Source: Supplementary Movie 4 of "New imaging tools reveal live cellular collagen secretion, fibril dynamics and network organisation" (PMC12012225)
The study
The authors tag the type I collagen chain Col1α2 with the bright fluorescent protein mNeonGreen (mNG-Col1α2) and use several kinds of live microscopy to follow collagen inside cells and after it is deposited outside them.

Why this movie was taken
It is the control for a test of microtubule disruption with colchicine, shown in a separate movie. The cells are cultured human HT1080 fibrosarcoma cells, which lack their own type I collagen, transfected with mNG-Col1α2. Green is mNG-Col1α2; white is microtubules (the live dye SiR-tubulin). Yellow rings mark objects detected by tracking software (TrackMate) and red lines are their tracks; both are overlays, not fluorescence. Single panel, Airyscan confocal. 60 frames, one two-channel frame every 412.88 ms (about 24 s in all); no clock printed. Scale bar 10 µm.

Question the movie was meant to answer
Without colchicine, how do the collagen-containing objects behave over time, and how do their positions and paths relate to the microtubules?

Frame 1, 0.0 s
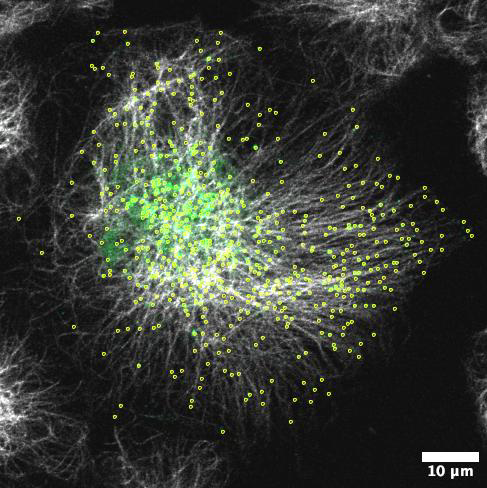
This fibrosarcoma cell is making a tagged collagen chain, mNG-Col1α2, and moving it through its secretory pathway. In collagen-producing cells, procollagen chains enter the ER, fold into trimers with the help of Hsp47 and prolyl hydroxylases, pass through the Golgi, and leave in carriers. Kinesins generally carry such cargo toward microtubule plus ends at the periphery and dynein brings it back. HT1080 cells have no type I collagen of their own, so all the mNG signal comes from the introduced chain; whether it forms normal trimers here cannot be seen. With microtubules intact, this control asks whether the collagen objects make directed runs along them, the baseline for colchicine.

At the start the microtubule array is well polymerised, fanning from a dense central region into a broad lobe of long, roughly parallel filaments. Most mNG-Col1α2 sits in a hazy central pool, probably ER and Golgi, while the neighbouring cells show microtubules but little or no collagen signal. Hundreds of detected objects crowd this centre and extend far into the lobe, many on or beside filaments. In the packed centre such overlap could be chance; the sparser lobe is the better test. A single frame gives no motion, so transport is still unproven.

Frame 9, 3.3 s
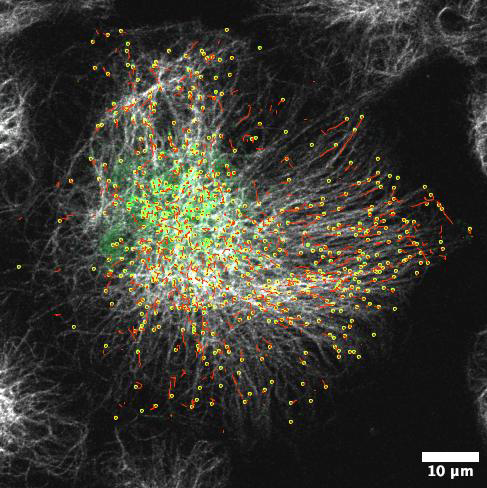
The cell is now visibly transporting its mNG-Col1α2 objects. In the lobe, their tracks lengthen into fairly straight paths running parallel to the radiating microtubules. Along the sparse upper flank, where chance overlap is less likely, three objects cover roughly 3.5 to 5 µm outward in 3.3 s. That is about 1.1 to 1.5 µm/s, too fast and straight for diffusion and close to the speeds of Rab6-positive secretory vesicles driven by kinesins in HeLa cells, 1.2 to 1.7 µm/s (PMC7710357). These runs head toward the periphery, where most plus ends should lie, so kinesin probably drives them. The microtubule array itself barely shifts, so the objects move along it and are not carried with it.

Behaviour is mixed. Some peripheral objects stay put, perhaps docked or detached from motors. Central tracks are short and variously oriented, as expected of confined ER or Golgi signal, though crowding also invites mislinked tracks. Paths crossing the lobe's tip are similarly uncertain.

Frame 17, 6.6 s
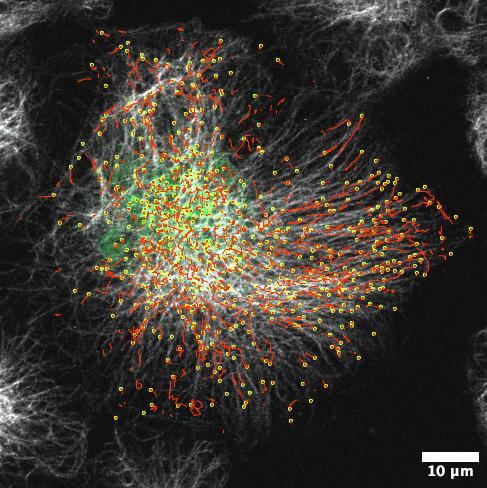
The cell keeps moving its mNG-Col1α2 objects along an almost unchanged microtubule array, and runs now alternate with pauses and a return. On the sparse upper flank, an object that had moved outward stays at the end of its path throughout. A second finishes a run of more than 5 µm along the same curved filaments, reaches within about 1 µm of the first, and from then on only one detection remains there. Converging on one spot suggests a shared stopping site near the cortex, perhaps a docking site; no loss of signal shows secretion. Another neighbour moves about 2.6 µm farther out.

Meanwhile an object that had run 3.5 µm outward there turns back and retraces about 2.4 µm along the same line. With plus ends outward, this probably means dynein has taken over.

Tracks also follow the curved microtubule bundle on the opposite side of the cell. Several peripheral objects along the lower edge have not moved since 3.3 s, while others nearby trace loops, probably untethered wandering or linking errors.

The denser web of tracks mostly reflects accumulated history, not more cargo. The central pool shows no clear depletion.

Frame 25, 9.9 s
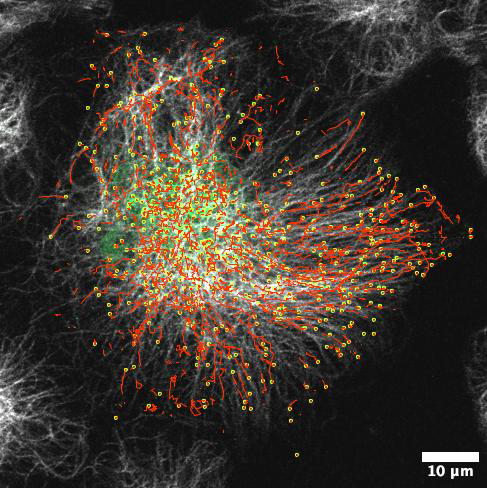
The cell moves its mNG-Col1α2 objects both ways along the microtubules, though outward runs remain the majority. On the margin opposite the lobe, one object runs about 3 µm outward while a near neighbour comes about 2 µm inward, both at roughly 0.6 to 1 µm/s. Near the lower edge one apparently returns about 3.5 µm toward the centre while another moves about 4 µm outward. On the sparse upper flank, the object that had turned back creeps a further 1.7 µm inward, ending near where it started. If plus ends face outward, the inward runs probably use dynein. These inward objects could be recycling or endolysosomal compartments carrying collagen, or carriers whose motors have switched.

Another object continues around the curved cell edge for about 4 µm, which fits guidance by bent filaments. The two objects that had run out on the upper flank now barely move, and several at the lower edge and lobe tip remain parked. One flank track has lost its object, which could mean loss of focus or detection and does not show secretion.

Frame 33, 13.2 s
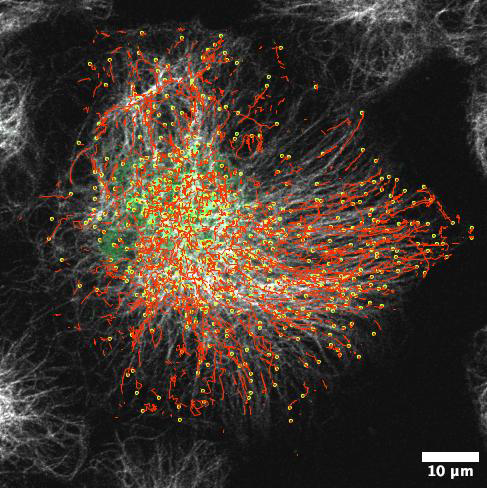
The cell keeps sending mNG-Col1α2 objects along its microtubules in brief bursts, while other objects stay parked. In the cleft between the upper part of the cell and the lobe, a track lengthens outward by about 2 µm. Close by, another object leaves a small cluster and covers nearly 3 µm in about 1.7 s, moving a little each frame, so this run is probably real. The longer path it appears to extend was left by other objects and should not be read as one journey across the filaments.

The two earlier outward runners on the upper flank, now still for several seconds, have barely moved, nor has the pair beyond the lobe tip. Such long stops fit tethering or loss of motor engagement better than free diffusion. The flank object that had come back inward pauses, then moves about 1 µm outward again. Having gone out, in and now out along one line, it has reversed twice, as cargo carrying both kinesin and dynein can.

Tracks also accumulate along the thick upper microtubule bundle, suggesting a shared route. The microtubule array and central pool are essentially unchanged, so nothing here shows net export.

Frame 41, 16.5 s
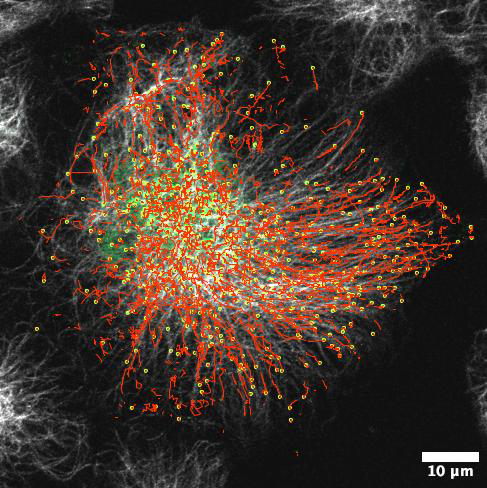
The cell continues two-way cargo traffic with long pauses. On the upper flank, the object that had gone out, come inward and turned again moves about 2.7 µm back outward, averaging near 0.8 µm/s along the same route. This suggests that one carrier can switch between dynein- and kinesin-dominated movement without leaving its track. Near the lower edge, another object advances about 2 µm outward along the radiating filaments.

Stopping still coexists with transport: the two earlier flank runners and the pair beyond the lobe tip stay parked, so a nearby microtubule alone does not keep an object moving. In the sparse gap beyond the cleft, an object that had barely moved for seconds starts outward late in the interval and covers about 2.5 µm in 1.2 s, a little in each frame and alongside a filament, as a motor-driven run would. On the margin opposite the lobe, another object moves about 4 µm straight outward at roughly 1.4 µm/s, also step by step. It crosses a space where no filament is resolved, so it may ride a thin or out-of-focus microtubule. The microtubule array and central mNG-Col1α2 pool remain stable.

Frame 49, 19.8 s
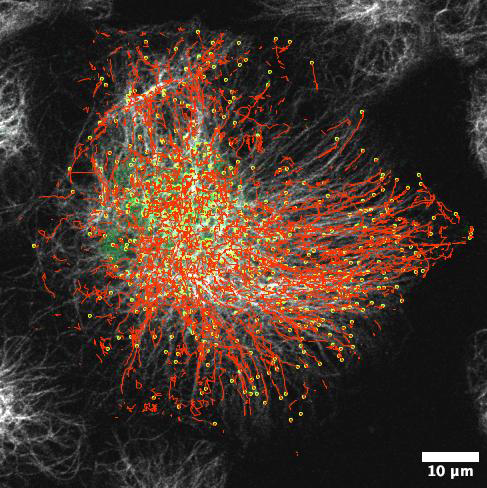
The cell keeps its mNG-Col1α2 traffic in the same stop-and-go state, with no sign that the microtubule array or central pool is changing. The reversing object on the upper flank continues outward, but only by about 1.3 µm. At roughly 0.4 µm/s on average it has slowed, perhaps through a pause or opposing dynein pull. The two runners beyond it have now stayed parked for more than 10 s, which favours tethering over a brief motor pause.

The object running in the gap beyond the cleft advances about 1 µm more along the same line in the first second, then holds still. A run of about 3.5 µm in all thus ends in a stop, the same sequence seen on the flank.

On the margin opposite the lobe, an object apparently travels about 4 µm along the edge before its detection is lost, perhaps following a curved peripheral microtubule. Beyond the lobe tip, a further object creeps about 1.5 µm outward toward the parked pair, and the detections there crowd together.

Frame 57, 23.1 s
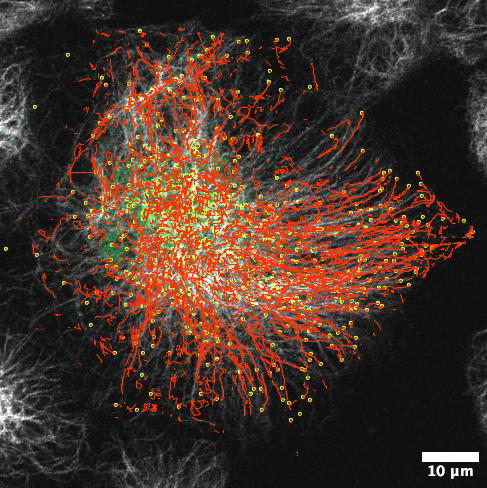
The cell ends the sequence in the same transport state: mNG-Col1α2 objects still make short runs along a stable microtubule array while others stay parked. Near the lower edge, a few appear to advance 1 to 2 µm outward beside radiating filaments. The two upper-flank runners and several edge objects hold their places, supporting long-lived tethering, whereas the crowded group beyond the lobe tip falls to one detection, by overlap or loss. The reversing flank object makes no further outward progress, shifting about 1 µm mostly across its route, which fits a pause with local wandering.

In the gap beyond the cleft, the stopped object is lost from detection at about 21.9 s. Shortly before, a second object appears nearer the cell body and moves about 3 µm outward to where the first had started. The two were present together, so this is a new arrival, not a return. Beyond the lower edge, one isolated detection has stayed within about 0.3 µm of the same place since the start, so it is a fixed particle of unknown origin; others come and go.

The central pool is not visibly depleted. The control baseline is therefore microtubule-aligned, intermittent traffic, about four-fifths of its longer runs outward, consistent with motor transport but not proof that it requires microtubules.

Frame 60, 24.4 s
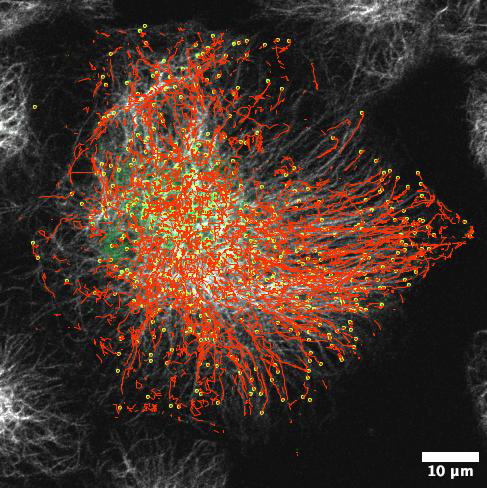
The cell's transport state does not visibly change in this last 1.3 s. Its microtubule array and central mNG-Col1α2 pool hold steady. The two upper-flank runners stay at their outer ends, and the reversing object shifts by less than half a micrometre, so all three remain stopped with filaments beside them. Several lower-edge objects also keep their places, probably tethered or disengaged from motors, while others there drop out of detection, which cannot be read as secretion.

In the gap beyond the cleft, the second object, which had run up to the first one's starting point, is lost from detection almost at once, so whether it would have followed the same route is unknown. The fixed particle beyond the lower edge is detected only intermittently now, without having moved, as expected of a dim object near the detection limit.

Colchicine would be expected to shorten the aligned runs if they need microtubules, but the parked objects might change little.

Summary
This fibrosarcoma cell makes mNG-Col1α2, holds most of it in a central pool that is probably ER and Golgi, and moves small objects carrying it along a radiating microtubule array. By 3.3 s, objects in the lobe and on its upper flank had made fairly straight outward runs along the filaments, some at about 1 to 1.5 µm/s. From 3.3 to 6.6 s, pauses were clear, one flank object turned back, and tracks also followed curved bundles. At about 9.9 s objects moved both outward and inward, and between 13.2 and 19.8 s the returning flank object ran outward again and then slowed. Meanwhile, two flank sites reached by outward runs by 6.6 s stayed occupied until 24.4 s. Kinesin and dynein probably drive these runs, since diffusion would rarely give such speed and straightness; a related cargo, collagen X, leaves the Golgi in vesicles that slow when the kinesin KIF5B is depleted (PMC6605799). The microtubule array and central pool did not visibly change. The thickening web of tracks is accumulated history, and secretion was not seen.

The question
Without colchicine, the collagen-containing objects alternate short directed runs with pauses, move in both directions but mostly outward, and often park near the cell edge. Of 62 straight peripheral runs longer than 2 µm, 49 went outward. They lay at a median of about 20° to the local filaments, against about 45° expected by chance. The flank, where chance overlap is less likely, shows this best from 0 to 6.6 s. Frames from 3.3 to 19.8 s show two-way movement and the double reversal, and frames from 6.6 to 24.4 s show parking. Not every run has a visible track: one crossed a space at the margin with no resolved filament. In the companion colchicine movie, where no filaments are visible, similar tracking found no run over 2 µm, which supports dependence on microtubules, though cell and magnification differ. Crowding and mislinked tracks still obscure the centre.

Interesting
First, two flank sites stayed occupied for about 18 s with filaments close by, and two objects converged on one of them. They may be tethered at a shared cortical site, perhaps before secretion; the authors describe a carrier elsewhere that waits at the plasma membrane before fusing. I am confident of the stop but not its cause. TIRF imaging with exocyst or ELKS markers and a pH-sensitive collagen tag could test this.

Second, one flank object went about 3.5 µm out, about 4 µm back, and outward again along the same route. Kinesin and dynein may share one carrier; purified dynein and kinesin-3 on one vesicle are enough to give such reversals (PMC10662051). It could also be a recycling or lysosomal compartment. I am fairly sure it is one object, since it was detected almost continuously. Rab and LAMP1 markers and acute motor inhibition would help.

Third, tracks gathered along the thick upper microtubule bundle by 13.2 s and followed its curve. It may be a preferred route, perhaps of stabilised microtubules, or simply hold more filaments. I am fairly sure of the alignment but unsure of the preference. Comparing traffic per filament, then staining the same cell for acetylated tubulin, would separate these.

